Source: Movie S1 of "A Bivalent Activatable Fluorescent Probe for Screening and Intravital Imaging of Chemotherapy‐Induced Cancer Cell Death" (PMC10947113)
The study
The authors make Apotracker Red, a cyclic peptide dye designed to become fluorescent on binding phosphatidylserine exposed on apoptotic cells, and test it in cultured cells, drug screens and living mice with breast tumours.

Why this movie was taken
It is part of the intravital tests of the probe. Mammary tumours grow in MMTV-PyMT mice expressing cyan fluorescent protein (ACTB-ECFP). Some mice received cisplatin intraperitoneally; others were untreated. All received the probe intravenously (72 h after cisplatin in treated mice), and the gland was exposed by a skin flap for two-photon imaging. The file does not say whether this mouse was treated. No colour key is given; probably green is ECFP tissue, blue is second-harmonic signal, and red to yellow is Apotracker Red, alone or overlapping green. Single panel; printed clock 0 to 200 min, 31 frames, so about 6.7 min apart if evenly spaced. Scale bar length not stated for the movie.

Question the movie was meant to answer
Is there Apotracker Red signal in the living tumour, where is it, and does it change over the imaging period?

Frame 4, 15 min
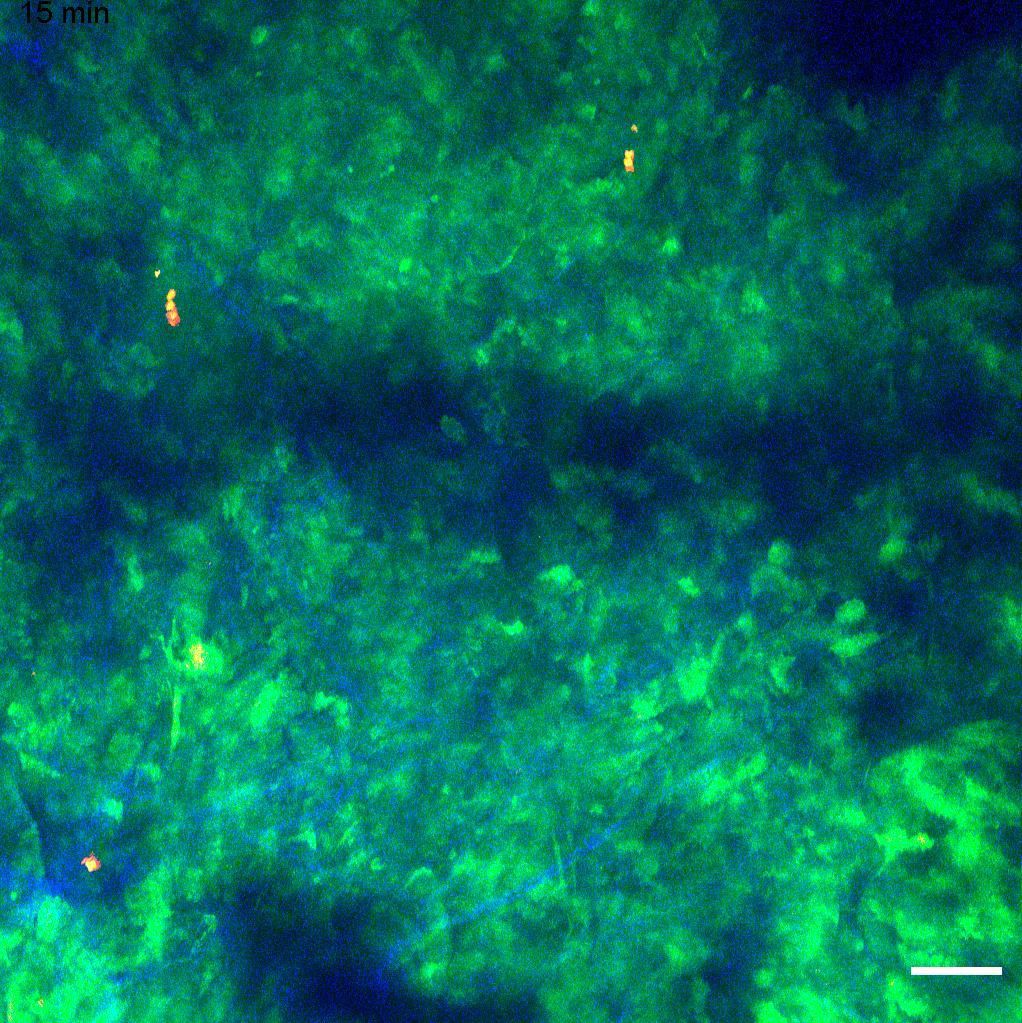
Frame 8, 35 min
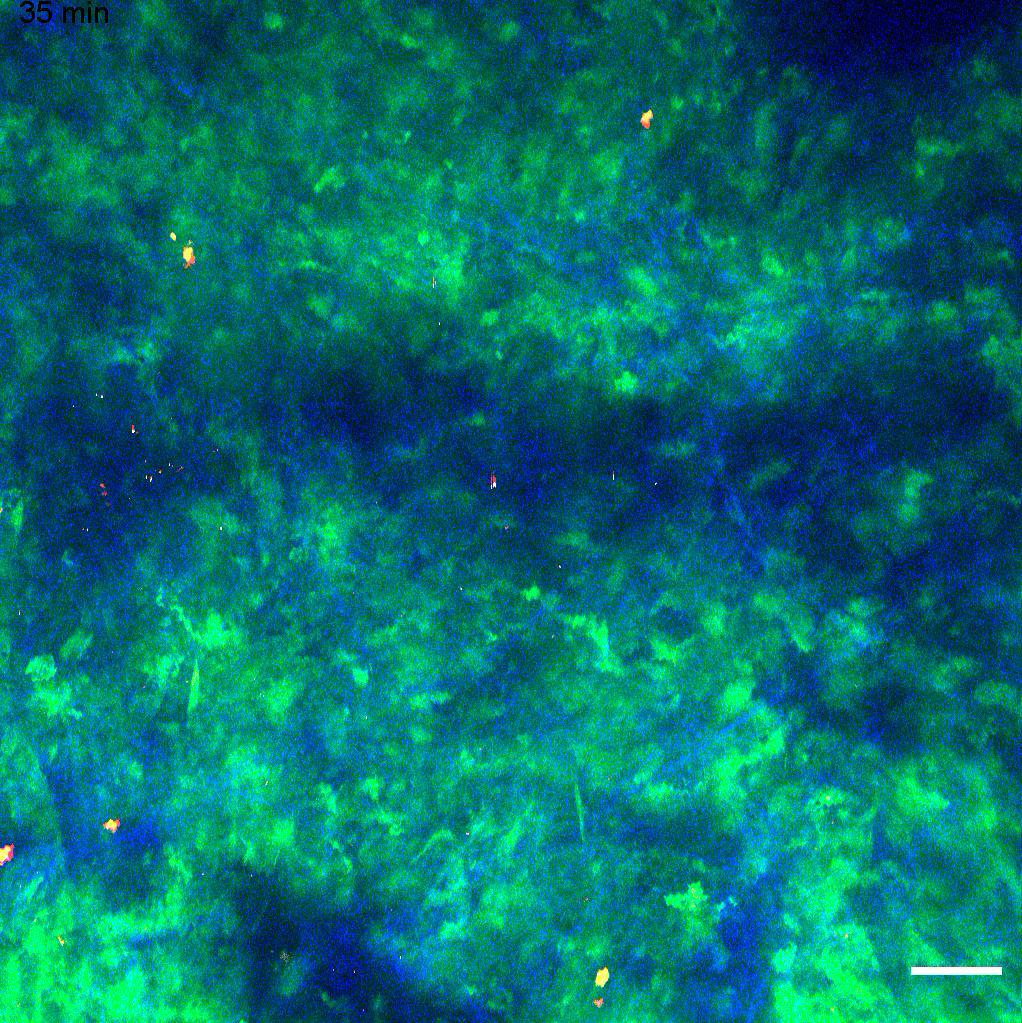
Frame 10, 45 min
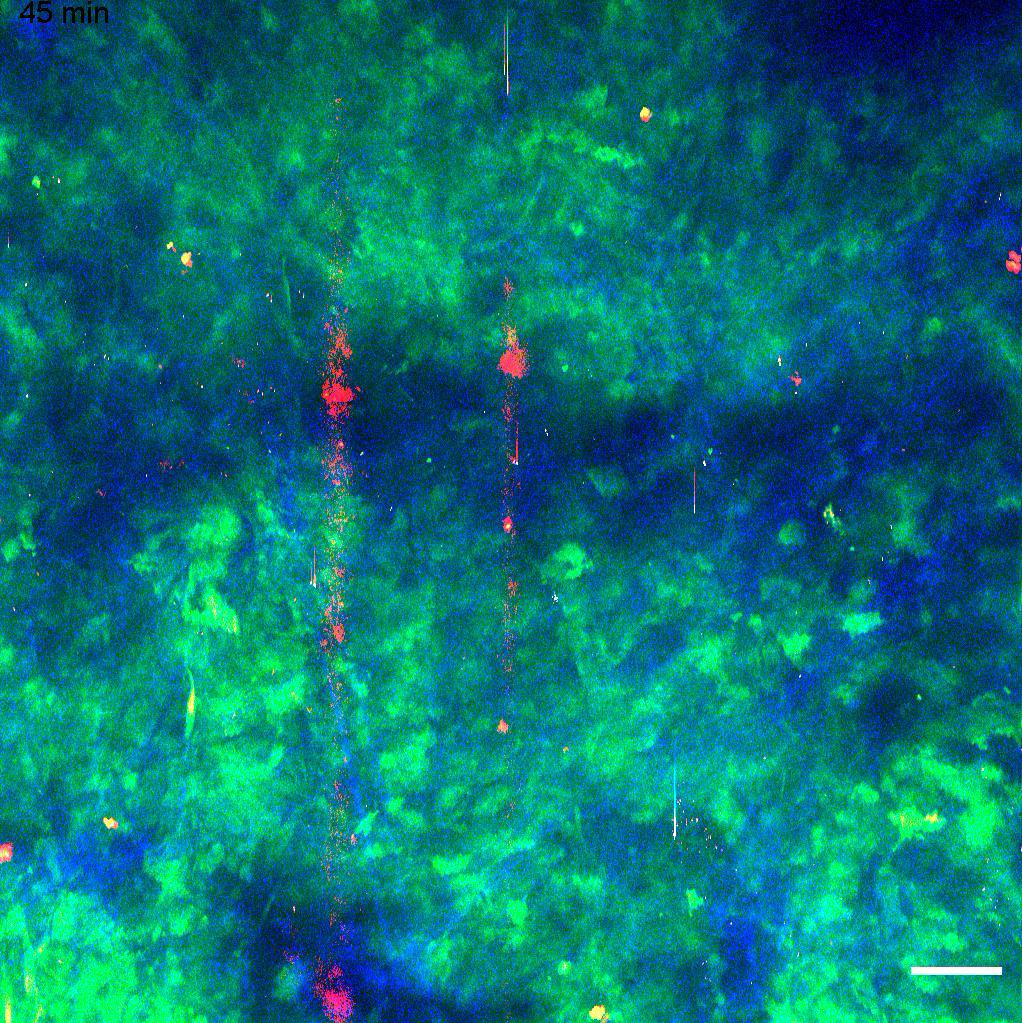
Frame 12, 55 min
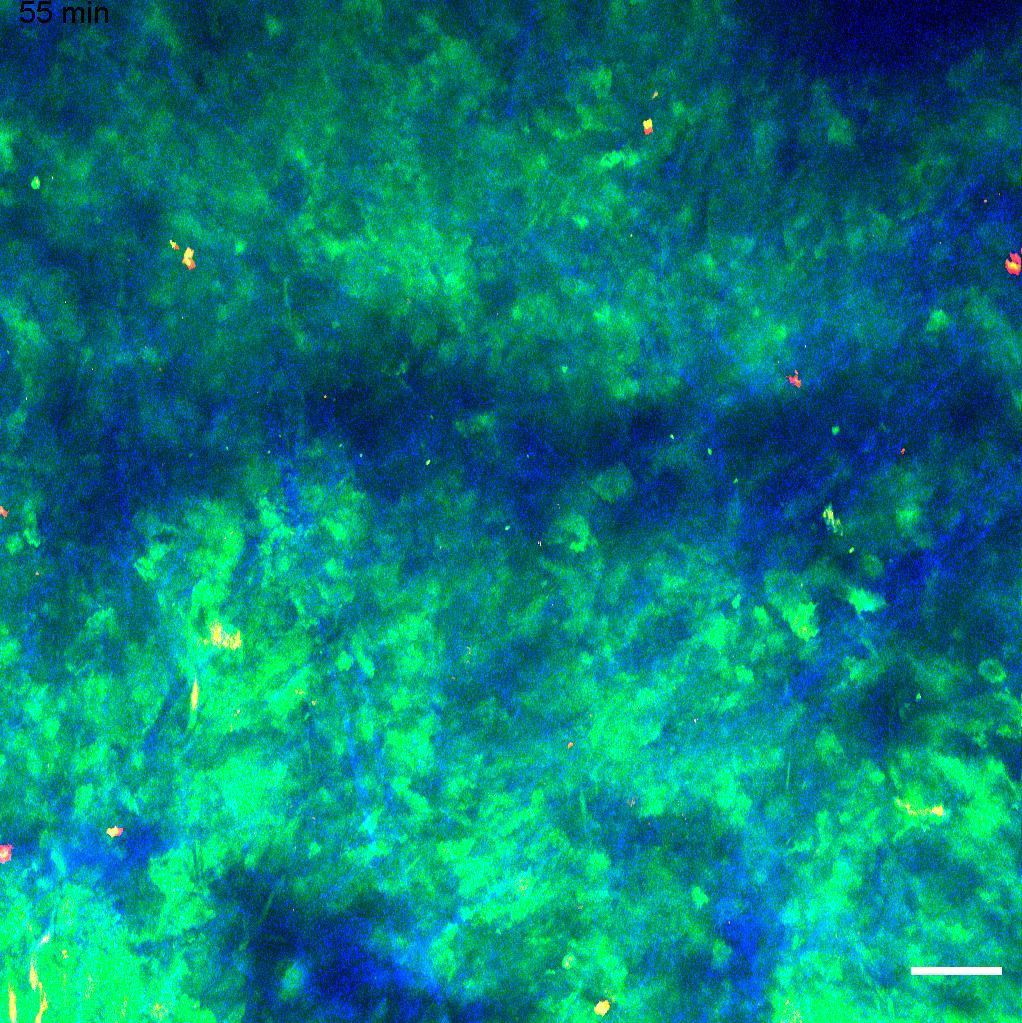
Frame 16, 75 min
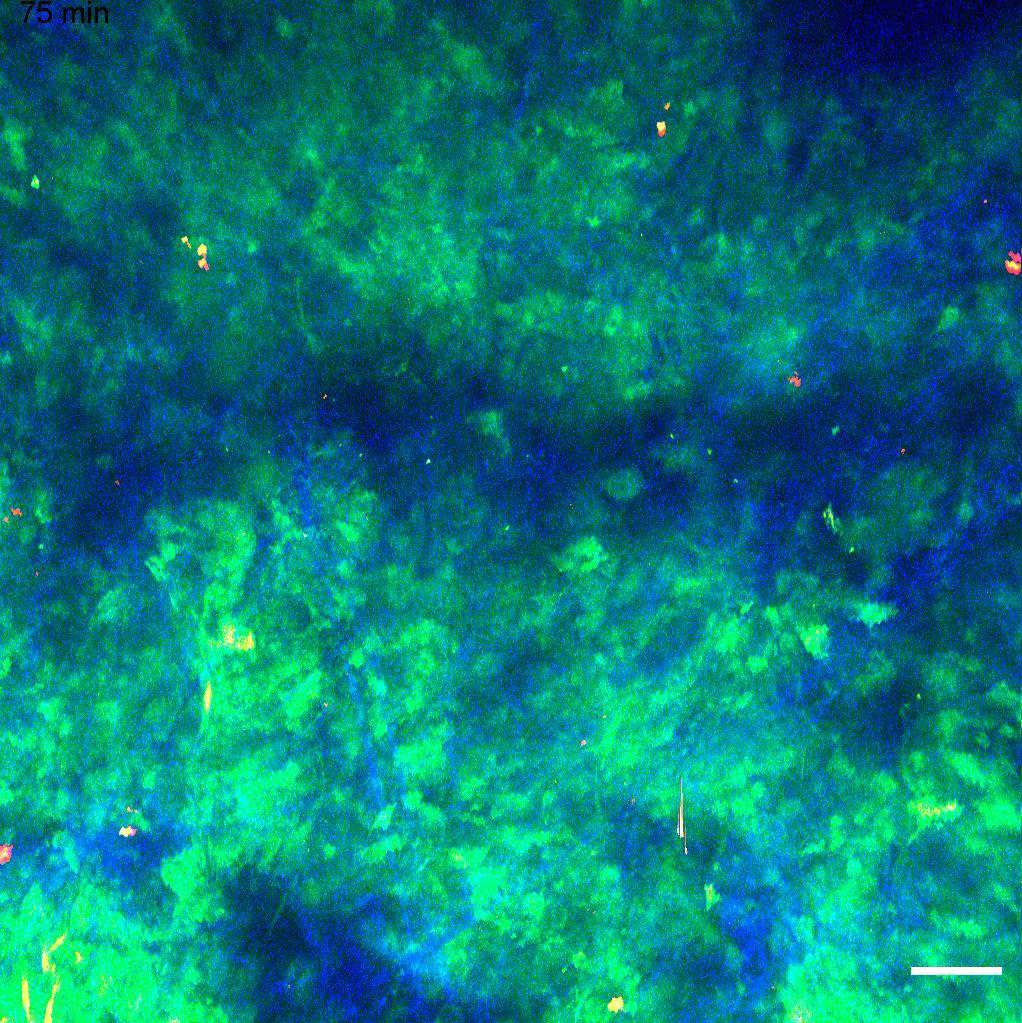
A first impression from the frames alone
Best candidate for one real death: a body that appears, breaks into a chain and shrinks. Frames: at 10 min this tissue is already in view, judging by its offset from the isolated upper body, and shows only the speck. At 15 min a lumpy body lies beside the speck, from 20 to 30 min it is a chain of pieces, and from 35 min it is one or two small pieces. At 115 min the original cluster and main collagen strand are back, so depth is probably close to that of 0-5 min, yet the body is still visible. Knowledge: scramblase activation exposes phosphatidylserine, and blebbing can break a cell up within tens of minutes. Inference: this order fits onset, fragmentation and partial removal, and the 115 min view weakens the earlier reading that a depth change alone revealed it. Depth matching is only approximate, and tissue motion can duplicate a body into a chain.

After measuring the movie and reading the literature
Dying cell's break-up is not demonstrated
A probe-bright spot in what is probably an untreated mouse tumour appears, splits and shrinks, but its pieces rejoin and re-split, neighbouring spots do the same, and the tissue view shifts when it appears, so the film does not show a cell dying.

A cell that exposes phosphatidylserine, breaks up and is partly cleared would be worth having from a living tumour, more so because this mouse is probably the untreated one (legend 1; field resembles Figure 5b).

Something does appear. The speck keeps its place relative to an isolated bright body, so the neighbouring site can be located. It is empty in both early frames that show it, 5 and 10 min. At 15 min it holds a 331-px body, at 20-30 min a chain, and from 35 min a smaller remnant.

The death story is not shown. The break-up does not run one way: the body is split in 9 of 21 frames, rejoining and re-splitting up to 110 min, and area levels off after 40 min. Five of six tracked bodies change piece number, and the isolated body, split in 9 of 24 frames, loses more than half its area by 115 min. Apoptotic fragments would not be expected to rejoin.

The appearance is ambiguous. Around the site, green texture matches well from 15 to 20 min (0.61) but only at the top of chance from 10 to 15 min (0.34), so the imaged tissue probably changed at that step. A body in the lower mass drops out at 10 min, returns at 15, fades, and returns at 55. But it is one of three controls; speck and isolated body stay throughout, so the change of plane was partial. A true arrival or onset remains possible.

I first took the chain to be motion copies. The direct tests did not support that: body and isolated body do not lengthen or split in step, green texture shows no echo, and the nearby speck stays compact. Motion in y remains likely, because elongation and the jitter between bodies are mainly in y, but the cause is inferred. It needs raw stacks, which are unavailable.

The 115 min frame does not serve as a depth control. The cluster had left over the top of the image and returned by a sideways shift; texture match to 5-10 min is within chance. Nothing independent follows: all seven frames stamped 170-200 min are exact copies of those stamped 80-110 min.

The paper calls untreated mice devoid of signal and the signal stable for over 3 h, and reports no such event. Motion distorting cell shape in intravital images is known (PMC6037484). I score the finding low; the copied frames matter to anyone using this movie as a stability record.

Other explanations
1. Real apoptosis with onset, break-up and partial clearance: about 10%. For: site empty in 2 of 2 frames, strong sudden signal, an undistorted speck beside a chain, no synchrony with the isolated body. Against: full size at first sight, 9 of 21 frames split with repeated rejoining, a plateau rather than clearance, shared area loss. The 74-px chain is about 40 um if the 93-px bar (my reading) is 50 um, long for one cell.
2. Real arrival or late labelling without break-up (debris, phagocyte, cell pushed in): about 22%. For: the same empty site and persistent neighbours. Against: view change at the same step.
3. Scanner noise or streaks as at 40-45 and 70 min: about 3%. Against: the body keeps its place beside the speck in 21 of 21 frames from 15 to 115 min.
Bleaching may add to the shared area loss, but does not explain rejoining.

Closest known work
Nearest: PMC6037484 (Galene; passages opened): physiological motion during acquisition can significantly distort the apparent shape of cells in intravital images. Same kind of artefact; no death probe, and no demonstration that it makes chains like these. PMC3543396 (passages opened): x-y and z motion artefacts in two-photon intravital movies. PMC10948145 (ADeS; passages opened): real intravital leukocyte apoptosis with blebbing and apoptotic bodies, median 8 frames; it shows the kind of morphology this movie lacks. PMC10947113 (source, opened): the same bodies in print, no event. PMC7740095: opened, search words matched nothing, abstract only. Left as new: nothing biological; only the identical-frame finding about this file.

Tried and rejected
Motion-copy tests: no frame-by-frame synchrony with the isolated body, no green echo at 14-28 px in frames 5-7, no speck elongation; I therefore no longer state motion copying as the settled cause. Frame 9 alone has raised y-correlation (0.30-0.11 at 14-28 px), from its visible vertical streak. Piece spacing: frame 5 has gaps of 18-19 px in the body and 18 in the isolated body, other frames mostly differ. 115 min as a depth match: texture to 5 min 0.36 (chance median 0.29, 95th 0.40), to 10 min 0.30 (chance 0.30); a single-patch 0.44 did not hold up. Collagen registration was too weak. Red-green channel shift: small, variable, no conclusion. Checks gave no result.

